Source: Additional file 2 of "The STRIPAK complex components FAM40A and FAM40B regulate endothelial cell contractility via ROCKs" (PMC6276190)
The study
The authors use siRNA to deplete CCM3, FAM40A or FAM40B, components of the STRIPAK protein complex, in cultured human umbilical vein endothelial cells (HUVECs), and test what these proteins do in stress fibers, cell-cell junctions, permeability and an in vitro angiogenesis assay on Matrigel.

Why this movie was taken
It is the control for a set of six movies (control, FAM40A or FAM40B siRNA, each with or without the ROCK inhibitor Y-27632). HUVECs were transfected with a control siRNA and, 48 h later, seeded onto a layer of polymerised Matrigel; this file's label indicates no inhibitor. Single panel, phase contrast, 4x or 10x objective (which one is not stated), no fluorescent marker. Filming began 1 h after seeding, at 37 °C and 5% CO2, with one frame every 30 min for about 24 h (47 frames in the file). No clock or scale bar is printed.

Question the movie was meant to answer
How do control endothelial cells move, change shape and arrange themselves on Matrigel over about a day?

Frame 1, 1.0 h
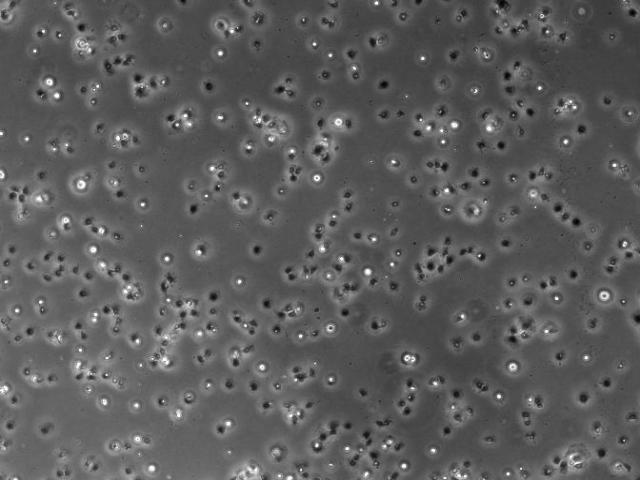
Human umbilical vein endothelial cells, dispersed from their monolayer, are settling on Matrigel, a soft basement-membrane gel rich in laminin and collagen IV. On such gels, endothelial cells normally bind matrix through integrins, extend actin-driven protrusions, pull on the gel and on one another with actomyosin, and join through VE-cadherin junctions. Over hours this rearranges them into cords around cell-free spaces, mostly by migration and traction rather than division. The study asks how STRIPAK proteins, which it links to stress fibres and junctions, shape this behaviour. These cells carry control siRNA and no ROCK inhibitor, so their contractility should be intact and they set the baseline.

One hour after seeding, the cells are in an early attachment state: nearly all are still compact and rounded, and few show clear protrusions. They lie scattered as singles, pairs, small clumps and a few short rows, with no connected network. The clumps may reflect incomplete dissociation, chance settling or early adhesion, which one frame cannot separate. Some cells look dark and others bright, probably because they sit at different heights or have flattened to different degrees, so brightness alone does not identify dead cells. The uneven spacing may bias where the first contacts form.

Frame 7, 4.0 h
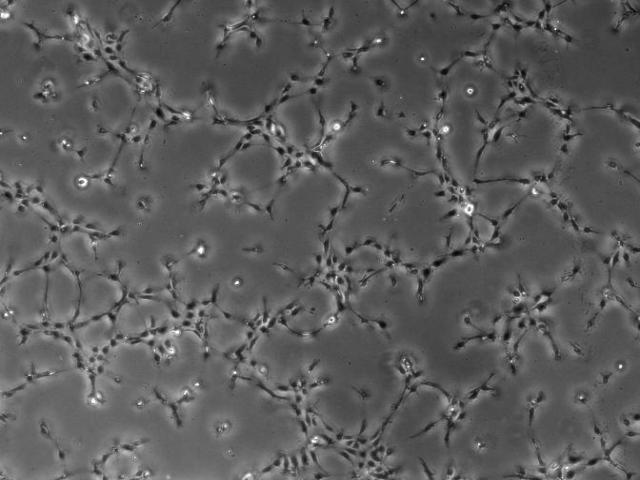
The endothelial cells have gone from attachment to network assembly in three hours, too quickly for division to be the main cause. Within the first hour, neighbours in the existing clumps and rows spread, elongate and line up into short chains, presumably as integrin adhesion lets actin-driven protrusions grip the gel. From about 2.5 h, chains branch and join. In the lower left network, slender cells reach down from one chain to the cord below, and by 3.5–4 h they close cell-free loops.

Several early clumps have become multicellular nodes, supporting the idea that initial spacing biases the pattern. Thin, often taut-looking bridges between nodes suggest actomyosin pulling on cells and matrix, but neither gel strain nor VE-cadherin is visible, so tension and junction maturity are inferred. Assembly is incomplete: a star-shaped cluster toward the lower right still has free-ended arms, and a minority of cells remain round and unincorporated.

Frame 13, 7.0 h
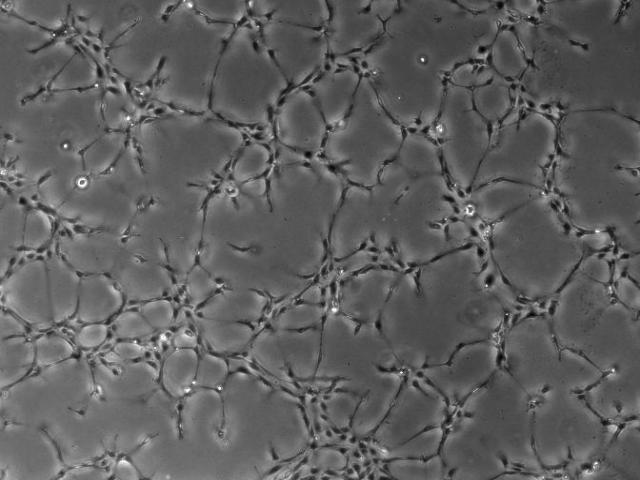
The endothelial cells are now linking separate patches into a nearly continuous network, while testing and discarding some connections. The star-shaped cluster draws into a narrower cord: one arm reaches cells to its right by about 5.5 h, a slender process bridges it to the node above by 6 h, and by 6.5–7 h lower arms also meet cells below and beside it. This fits protrusion and capture followed by actomyosin shortening, though migration along the arms could contribute.

In the lower left network, one bridge across a large loop thins to a faint strand, while its neighbour detaches at 4.5 h and a bridge spans that place again by 6.5–7 h. Above it, a short chain nearly reaches the network at 5.5 h, then withdraws. Contacts are therefore still reversible, probably depending on adhesion withstanding pull. Smooth, rounded small loops are consistent with tension along their cords, though roundness alone does not measure it. A few cells remain outside the network.

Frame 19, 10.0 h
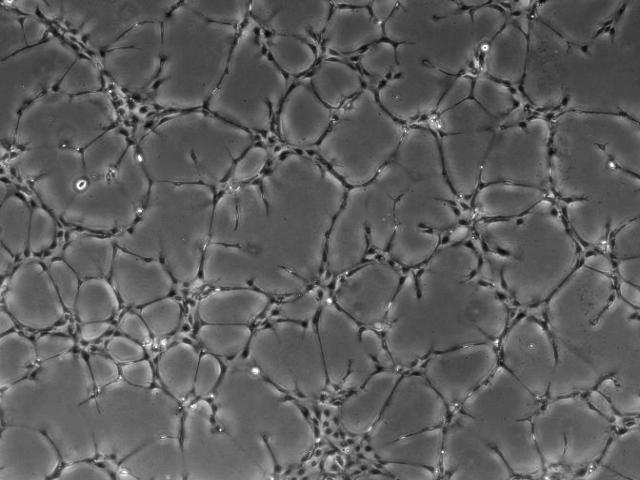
The endothelial cells are closing most of the remaining gaps and redistributing along cords that already exist. The clearest join is beside the upper left node. An arm of the lower network reaches an isolated cell pair by 8–8.5 h, a branch from the node meets it by about 9 h, and together they close a large loop. A process from the node to the right then crosses the gap and joins that loop at 10 h. Short steps through relay cells suggest capture by protrusions, perhaps guided by strained or remodelled matrix.

The faint strand noted earlier was not lost: it darkens into a cord by about 8.5 h, probably as cells move along it. Turnover continues: a nearby loop opens around 8.5 h and reforms, and one lower arm of the former star cluster lets go of its neighbours by 7.5 h, half an hour after the chain looked complete, and is still free at 10 h. Some cells on the cords round up briefly; division, death and temporary detachment cannot be distinguished here. Free-ended branches remain, so the network is connected but not settled.

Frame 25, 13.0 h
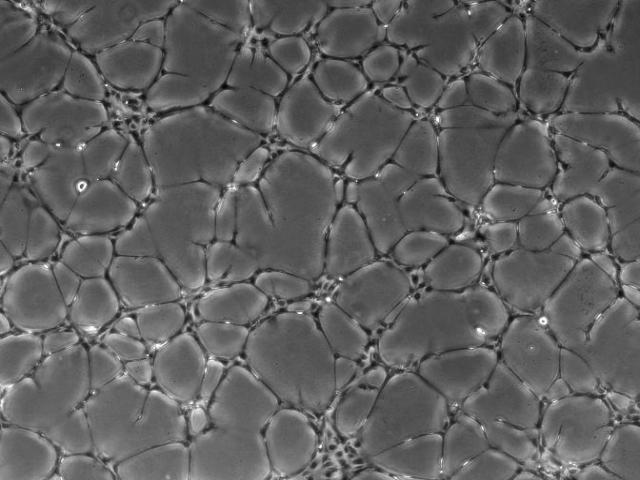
The endothelial cells are shifting from linking patches to subdividing and coarsening their mesh. Free-ended branches become bridges: a branch from a small node beside the central node meets the cord rising from the central node by about 11.5 h, fencing off a narrow loop, while arms beside the right-hand node join neighbours and enclose two loops by 13 h. The arm that the former star cluster lost at 7.5 h reaches the cord below by about 12–12.5 h. In the large left loop, an inner cell on the right side sends a slender process to the neighbouring border by about 11.5 h; the fine strand from the loop's round cell to the lower border was already present by 7 h. Repeated capture by protrusions explains this better than cell number alone.

Loss runs in parallel. A small loop in the lower left shrinks from 10 h to a slit, as its bordering cords draw together and probably merge under actomyosin pull and cell–cell adhesion. The long horizontal bridge above thins by 13 h. The broad bottom node also narrows, possibly by compaction or by cells moving onto the adjoining cords. Straighter strands and polygonal loops suggest tension balanced across junctions, though force is not measured.

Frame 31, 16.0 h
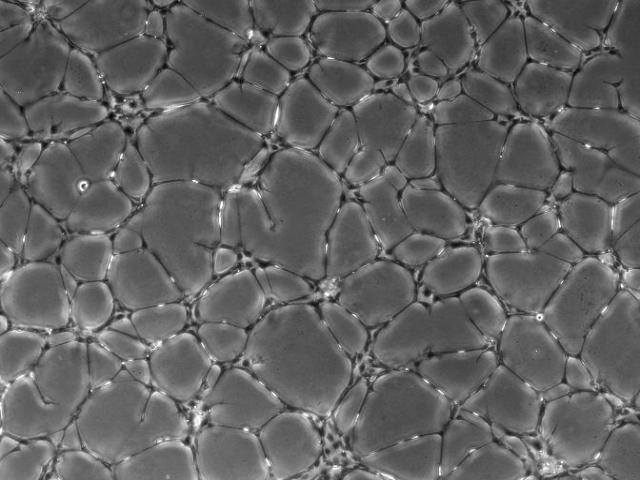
The endothelial network is still remodelling: cells add crossings inside large loops while neighbouring cords contract and merge. Between the central and right-hand nodes, a free-ended branch has become a branched bridge by 16 h, dividing one loop. On the right, another long-standing free arm has reached the opposite cord and closed a polygon. Both fit protrusion and capture, so the cells remain exploratory 15 h after filming began.

Coarsening continues beside them. In the left loop, a strand below the upper cord draws up against it, leaving slits, as if cells were zipping together through adhesion and actomyosin pull. A small loop nearby closes, then shrinks and rounds, while above the bottom node a thin partition disappears and its small loops collapse. The central node is now a compact, phase-bright clump, probably cells piling up or rounding, though death cannot be excluded. Other branches stay free-ended, one curling at its tip, so capture is not guaranteed.

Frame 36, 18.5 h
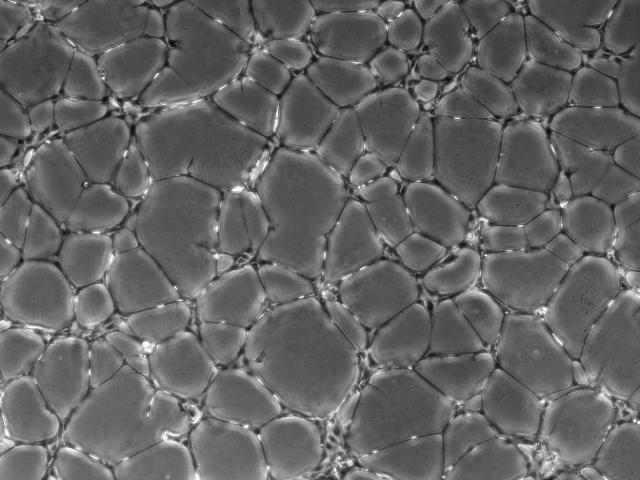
The endothelial cells are turning exploratory arms into partitions, so the mesh now has fewer loose ends. The curled central arm reaches the cord below by about 18 h and closes a narrow loop, so its curl was not a failed attempt. Free arms at the lower left and upper right also join neighbouring cords. Right of the bottom centre, a broad loop that already had one oblique crossing gains a second, hair-thin at 16.5–17.5 h and firm by 18 h. Straightened bridges are consistent with actomyosin tension after capture.

Exploration continues: a short process emerges from the long bridge in the left part of the network around 17.5–18 h, and other arms stay free-ended. In the left loop, a cell that had stayed round and bright since about 2 h, long after strands anchored to it, collapses between 17 and 17.5 h to a small remnant about a third as wide. Re-spreading along the strands, detachment and death all remain possible. The central clump shrinks, probably as cells move onto adjoining cords, though shedding is possible. Elsewhere small loops still contract, so coarsening persists alongside subdivision.

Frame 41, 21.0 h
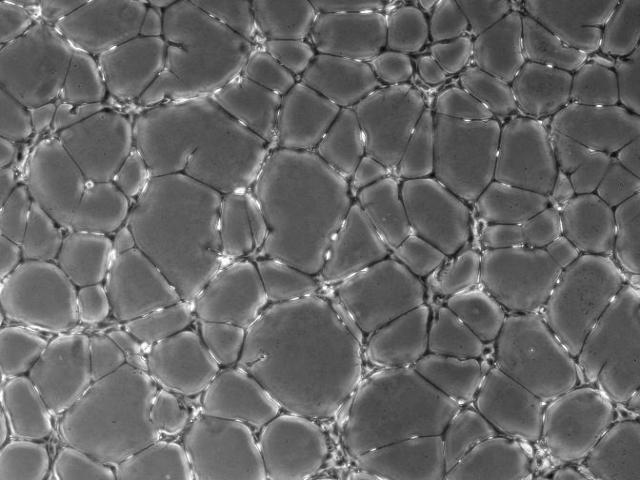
The endothelial network has entered slower, local remodelling: most large loops keep their borders, while small loops are eliminated as their cords merge. The little loop beside the node where the curled arm landed collapses into a compact bright cluster, a crescent-shaped loop right of centre narrows sharply, and small loops in the upper right disappear. Actomyosin contraction with cell–cell zippering probably drives this, since short cords bring opposite walls within easy reach.

Capture continues less often. At the lower left, a hooked arm and a process from the neighbouring node close a small loop by about 21 h, and in the upper right a free process seen from 19.5 h crosses a loop to form a new partition by 21 h. The process on the long bridge remains free-ended.

Rounding is harder to read. At the left-loop junction a bright rounded body reappears by 19.5–20.5 h with strands still attached; it may be the same cell rounding again or another arriving along a strand. Another cell, projecting into the large lower-central loop, rounds at 19.5 h, and by 20 h a rounded tip sits on a slender stalk, so it has only partly re-extended.

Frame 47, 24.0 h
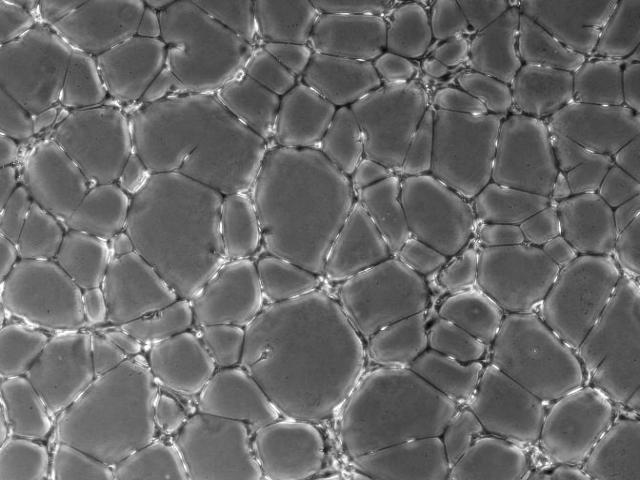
The endothelial network ends the movie connected but still simplifying: large loops mostly keep their borders, while cells remove small ones by drawing cords together. Left of the large central loop, a slender partition merges with the neighbouring cord by about 22.5 h, turning paired narrow spaces into one. Small loops in the lower left narrow further, and several in the upper right flatten. This again fits adhesion with actomyosin shortening, though migration along cords could contribute.

New capture is scarce. The process on the long bridge remains free-ended, so protrusion alone does not ensure connection. In the lower-central loop, the projecting cell rounds again at 21.5 h and extends by 22 h, still with a small rounded tip, so partial rounding is reversible there. At the left-loop junction the bright body becomes smaller and shifts away from the junction while its strands persist, which fits a cell redistributing along a strand.

Without ROCK inhibition, these control cells thus assemble and coarsen a mesh without widespread breakdown by 24 h. Phase contrast does not show whether cords contain lumens.

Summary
HUVECs on Matrigel build a network by adhering to the gel, extending protrusions, pulling on matrix and neighbours, and joining into multicellular cords. Integrins, actomyosin and VE-cadherin are the likely machinery, known from other work and not labelled here. At 1 h the cells are rounded and scattered. By 2 h they spread and align into short chains, and from 2.5 to 4 h chains branch and close the first loops, too fast for division to be the main cause. By 7 h patches are nearly continuous, though some contacts detach and reform. By 10 h most large gaps are bridged. From about 11 to 18.5 h, free-ended arms reach opposite cords and subdivide large loops, while neighbouring cords merge and small loops disappear. After 18.5 h new captures become fewer and loss of small loops is the most evident change. At 24 h the network remains connected, with compact nodes and straight cords, and is still slowly simplifying.

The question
The movie answers the descriptive question clearly for this field. Control cells change from round (1 h) to elongated and chained (by 4 h), link patches into a network (7–10 h), subdivide it by protrusion and capture (13–18.5 h), then coarsen it without widespread breakdown (to 24 h). It answers the mechanism only partly. Straight cords and shrinking loops fit actomyosin tension, but force, junctions and single-cell tracks are not visible, and cells within cords are hard to follow at 30 min intervals. In the matching control movie with ROCK inhibitor, cells lag, with many patches still unlinked at the equivalent of 10 h, yet a mesh with smooth, rounded loops forms by the last frame. ROCK activity may therefore speed assembly, but mesh and loop roundness do not prove ROCK-driven tension. One field per condition cannot settle this, or what FAM40A and FAM40B contribute; that needs replicates.

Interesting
1. Loop fate may depend on size, but only weakly. Between 13 and 24 h a small loop at the lower left shrinks to roughly a third of its area, while the large lower-central loop grows modestly, recalling foam-like coarsening. Across the field, however, size did not predict growth from 16 or 18.5 h onward; a weak trend appears only from 20 to 24 h and depends on how loops are outlined. Confidence is low. Outline loops with a membrane label to test whether area or side number predicts growth, then cut cords by laser and measure recoil.

2. Rounding on cords is partly reversible. The lower-central cell rounds at 19.5 and 21.5 h and extends after each, though keeping a rounded tip. The left-loop case is less clear: a cell round from about 2 h collapses at 17.5 h, and a bright body reappears by 19.5–20.5 h, possibly another cell. Contractile pulses, failed protrusions, or death and replacement could explain this. Confidence is low to moderate, because sampling is coarse. Image every 2 min with nuclear, F-actin and caspase reporters.

3. A thinned bridge can recover. A strand faint at 7 h became a cord by 8.5 h, so a residual process or aligned matrix may guide cells back. Confidence is low, from one example. Track labelled cells with labelled matrix and beads, and sever the strand to see whether cells still return.

